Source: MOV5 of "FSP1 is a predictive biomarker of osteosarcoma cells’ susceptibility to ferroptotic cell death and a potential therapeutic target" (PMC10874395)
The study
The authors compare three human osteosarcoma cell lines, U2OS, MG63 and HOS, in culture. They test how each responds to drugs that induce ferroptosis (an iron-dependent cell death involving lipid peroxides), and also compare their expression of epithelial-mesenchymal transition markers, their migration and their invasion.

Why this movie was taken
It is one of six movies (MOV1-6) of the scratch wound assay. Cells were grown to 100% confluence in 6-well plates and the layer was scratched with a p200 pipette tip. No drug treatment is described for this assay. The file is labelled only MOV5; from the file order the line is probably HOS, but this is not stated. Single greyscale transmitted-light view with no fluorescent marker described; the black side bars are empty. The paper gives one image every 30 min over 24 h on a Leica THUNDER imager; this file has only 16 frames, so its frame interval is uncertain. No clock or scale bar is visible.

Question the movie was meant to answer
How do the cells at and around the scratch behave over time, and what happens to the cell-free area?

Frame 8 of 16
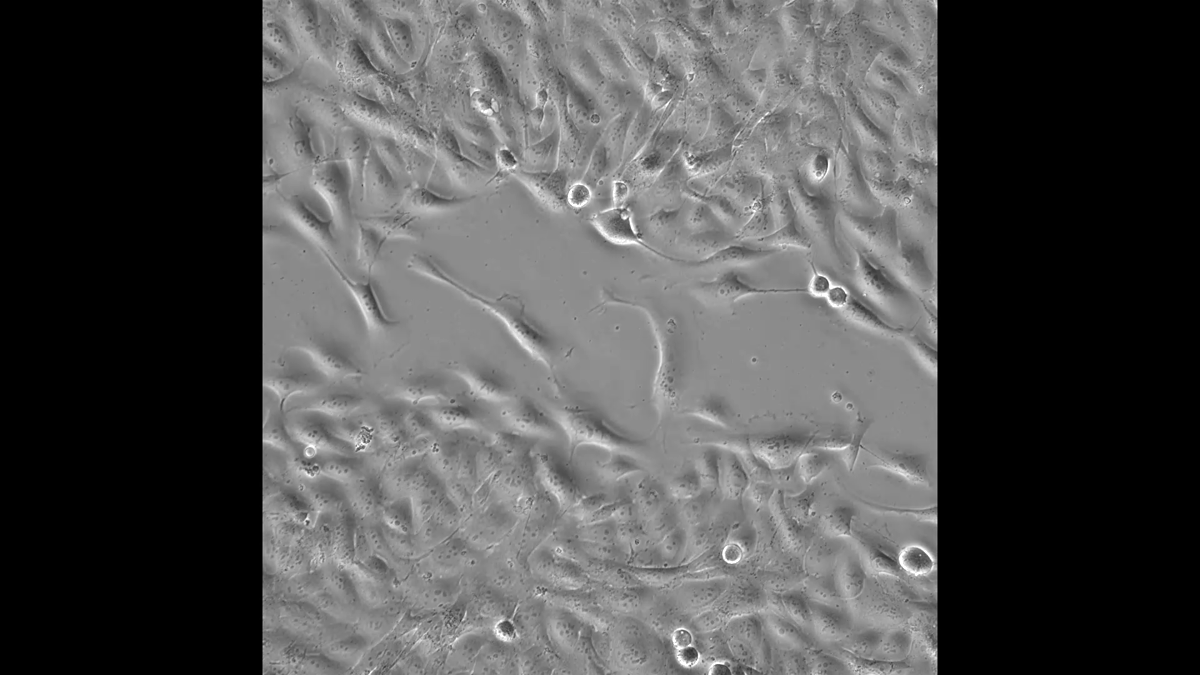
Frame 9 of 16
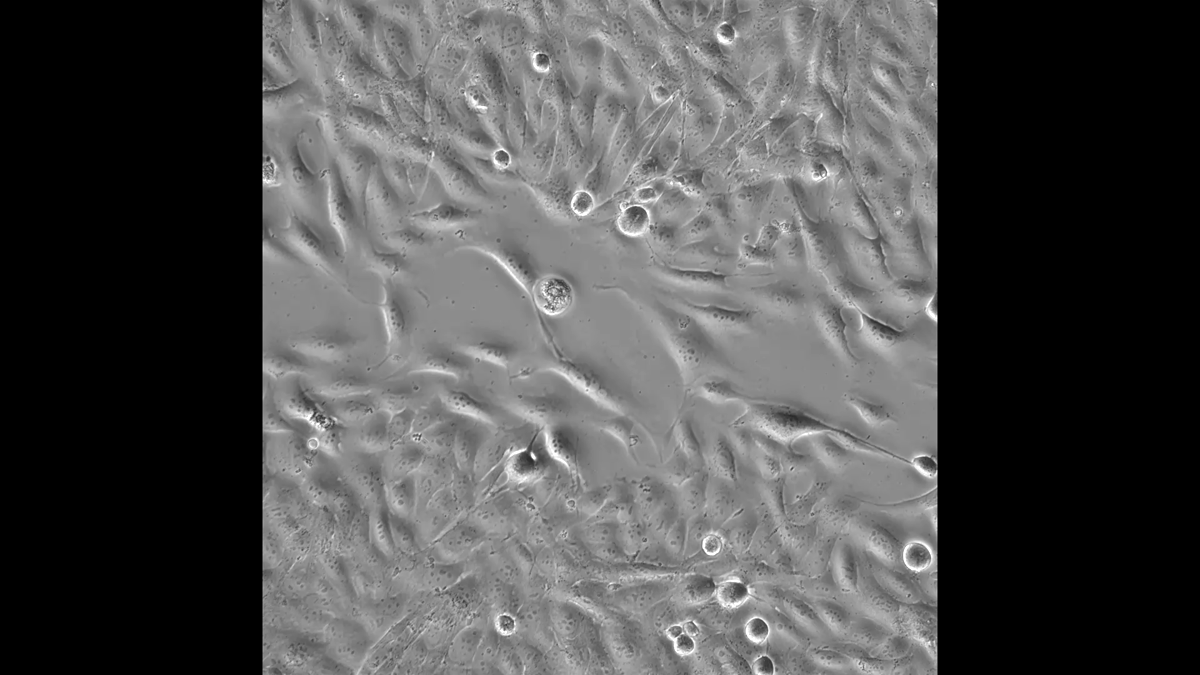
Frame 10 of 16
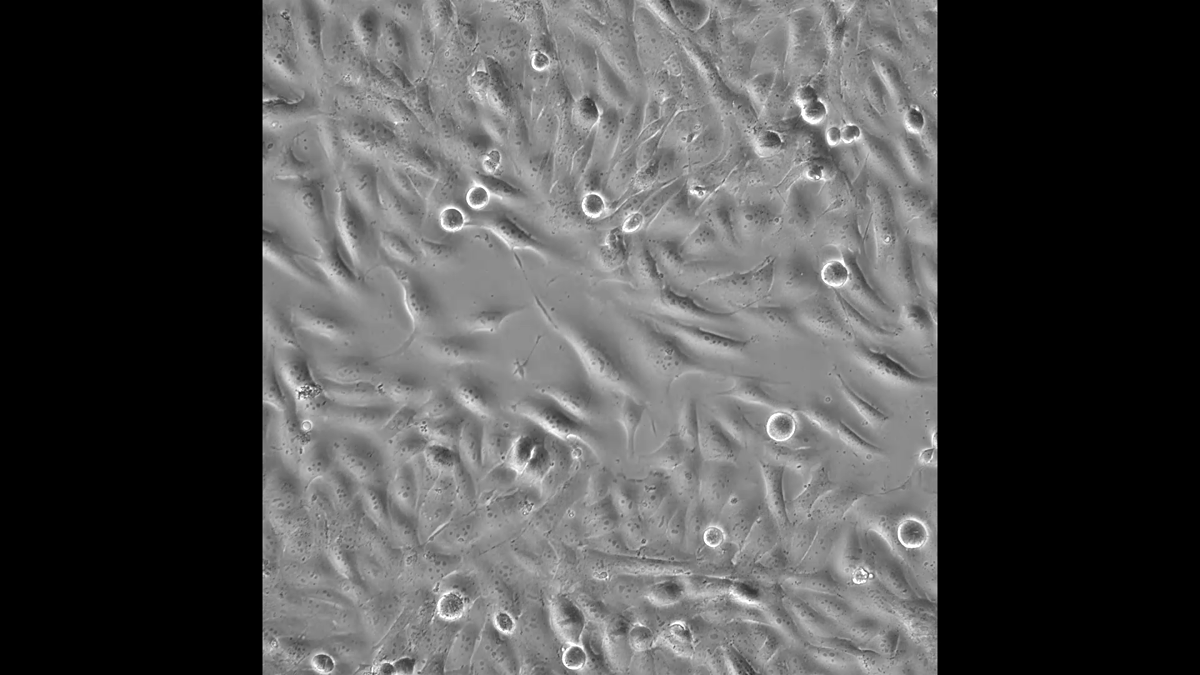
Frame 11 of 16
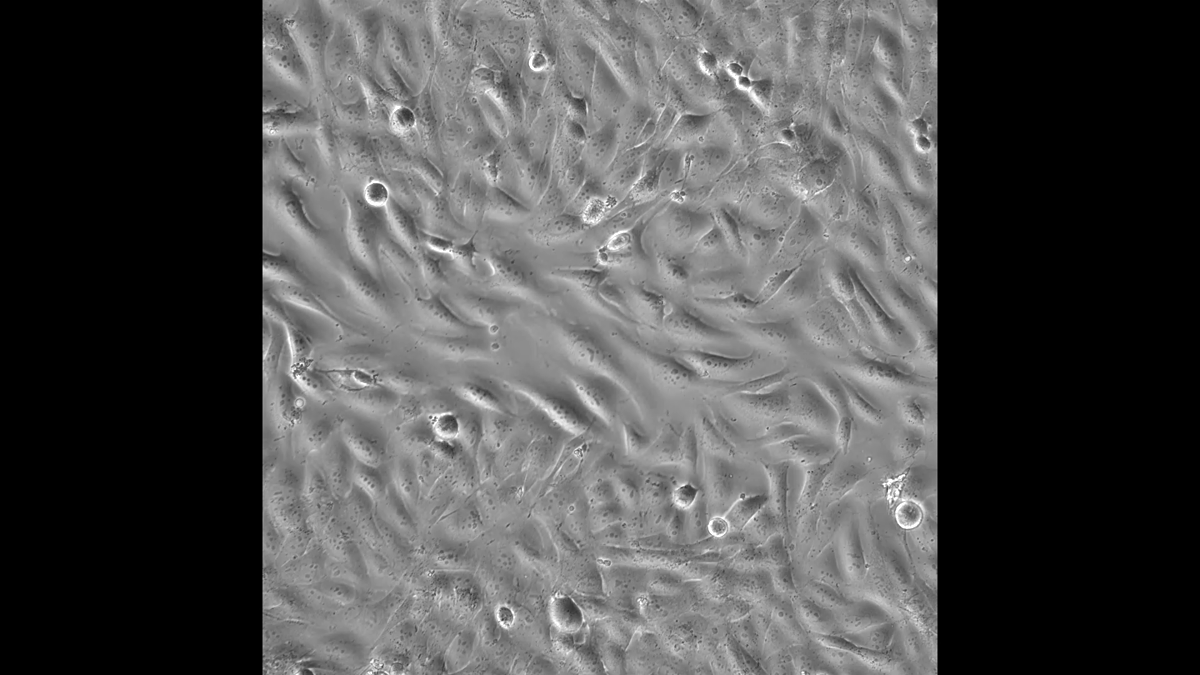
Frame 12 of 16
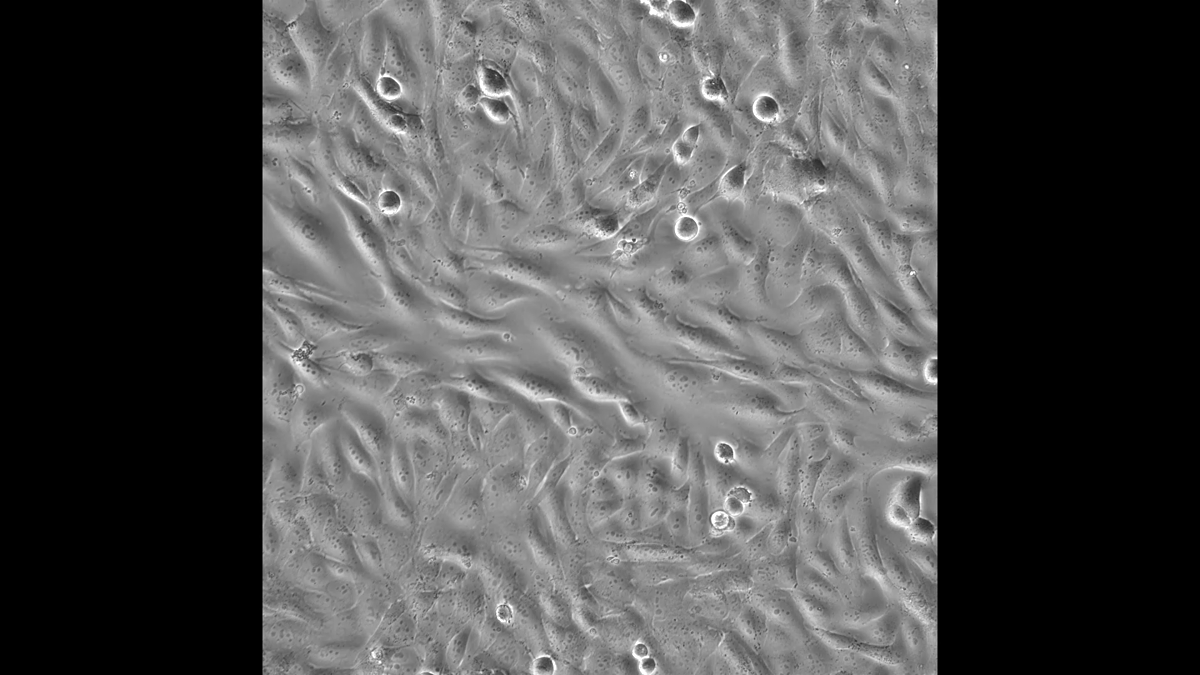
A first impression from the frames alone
Passive cargo keeps travelling after closure, suggesting the sheet still flows when no free edge remains. Seen: what looks like the same small sphere stays unspread from frame 8 to 16. It moves toward the old wound by a similar small step in most frames, and it also slides along the wound axis in the later frames. Its movement continues through frames 12 to 16, when the gap is already closed or nearly so. The granular clump also moves toward the wound up to about frame 14, but drifts along the wound axis in the opposite direction, so a simple stage shift does not explain both. Inference: the sphere and clump act as tracers of cells beneath them, and the sheet relaxes, compresses or shears after contact. The notes treated the sphere only as a question of viability and said there was no net front to advance, so this flow was not described.

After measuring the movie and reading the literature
Cell sheets keep flowing after wound has closed
In both movies of one bone-cancer cell line, after a scratch filled in, cells at the join kept moving but lost most of their net drift toward it, while cells farther back on both sides went on drifting toward the closed wound until the movies ended.

Two tests the claim would need are unavailable or failed: there is no unwounded layer to compare with, and a texture proxy for crowding at the join showed no change. Cause and compaction are therefore untested.

What is seen is still clear. When the two sides of a scratch meet, the usual reading is that migration is over. In 2 of 2 HOS movies it is not. Smooth, cell-free area falls to 2-3% by frame 13. From then on, cells at least 170 px from the join keep drifting toward it in 6 of 6 frame pairs, at 4.9-8.5 px per frame, from both sides. Near the join, net convergence falls from about 6 px per frame (12->13) to 0.4 in MOV5 and 0.2 in MOV6 (15->16). Before closure the fastest inward flow was near the wound; afterwards it is behind.

The last check corrected me. Cells near the join have not stopped: they still move 7-11 px per frame, without a common direction toward the seam. Without subtraction of fixed marks, MOV6 retains a small near drift of 1.6-2.3 px. Near and far differ without overlap in 4 of 6 pairs. The far flow also weakens by the last pair.

Drift is not the cause: marks on the plastic stay within a pixel, most clearly in MOV6, and the sheets move in opposite directions. A known shift was recovered, and mirrored frames gave about a tenth of the real matches, with a mean not exactly zero.

The objects that prompted the finding are weaker evidence. The small sphere probably persists from frame 8 to 16 and moves 59 px toward the wound, broadly with the cells beneath, but slides farther along the axis than they do. The clump travels 81 px left while its neighbours do not; it seems to ride one cell. Shear between the wound's ends is not supported.

The best description is delayed spread of arrest from the join. Retained polarity, a density gradient or growth pressure could drive it; nothing here separates them. U2OS and MG63 movies never close, so the claim is limited to these two HOS fields.

The source paper reports only start/end images and covered area; its original-data file holds blots. The nearest paper opened, on large epicardial gaps, shows late contraction of the front under growth pressure; colliding MDCK islands instead reverse. This is a modest new case of known sheet mechanics, to be repeated with nuclear labels, an unwounded control and longer recording.

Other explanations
1) Stage drift: excluded; marks hold to 1 px and the two sheets move in opposite directions; <2%.
2) Objects riding single cells or sliding: true for part of their motion, especially the clump and the sphere's along-axis travel; does not explain PIV of the sheets.
3) Wound not fully closed: about 15%. Thin areas last to frame 12-13 and membrane-level holes could escape the texture measure. Frame 12 was therefore not counted as closed.
4) Division or growth pressure from outside the field: compatible, not separable from persistent crawling.
5) Near-zone loss is a product of analysis: the seam line was drawn by eye and the fixed-pattern subtraction matters. Raw MOV6 keeps 1.6-2.3 px/frame near the seam. This weakens 'zero', not the near-versus-far difference in 4 of 6 pairs.
6) PIV false matches: about 10% of vectors with a small positive mean, a few tenths of a pixel against 5-8 px.
7) Along-axis shear between the wound's two ends: not supported by local PIV.
8) Ordinary inward drift of any confluent layer: opposite directions on the two sides argue against it, but no unwounded movie tests it.

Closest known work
NEAREST: PMC13404738 (preprint, passages read): millimetre circular gaps in MEC1 epicardial cells; PIV shows the front region contracting in area close to the end (24 h), attributed to growth-driven compression. Same: inward flow that compresses the front late. Different: epicardial cells, circular stencil gap, mechanism measured.
PMC9276766 (passages read): colliding MDCK islands, PIV kymographs after contact; equal islands reverse to divergent flow shortly after collision, unlike the continued convergence here. It also cites epithelial boundaries that induce deformation waves long after collision.
PMC4109844 (passages read): scratch assays with a coordination wave travelling back from the wound; displays a post-closure phase but limits later analyses to before first contact.
PMC5990758 (passages read): monolayers spreading into free space; velocity set by density, backward waves; no closure.
PMC7991799 (passages read): edge velocity in scratch assays; an empty mask when the gap is closed.
LEFT AS NEW: only the near/far split of net convergence after scratch closure in HOS cells, in two movies.

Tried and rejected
My first version said seam cells slow almost to a stop: rejected by the speed measurement (7-11 px/frame). Whole-frame phase correlation: dominated by opposing motions. Sphere and clump as a shear measurement: contradicted by local PIV along the axis. Texture length as density proxy: no change, sensitivity unproven. First PIV pass locked to zero near the lower sheet in early frames, probably on fixed marks or background. Frame 8-to-16 match as null replaced by mirrored frames. One camera-dirt spot discarded as a plate mark.

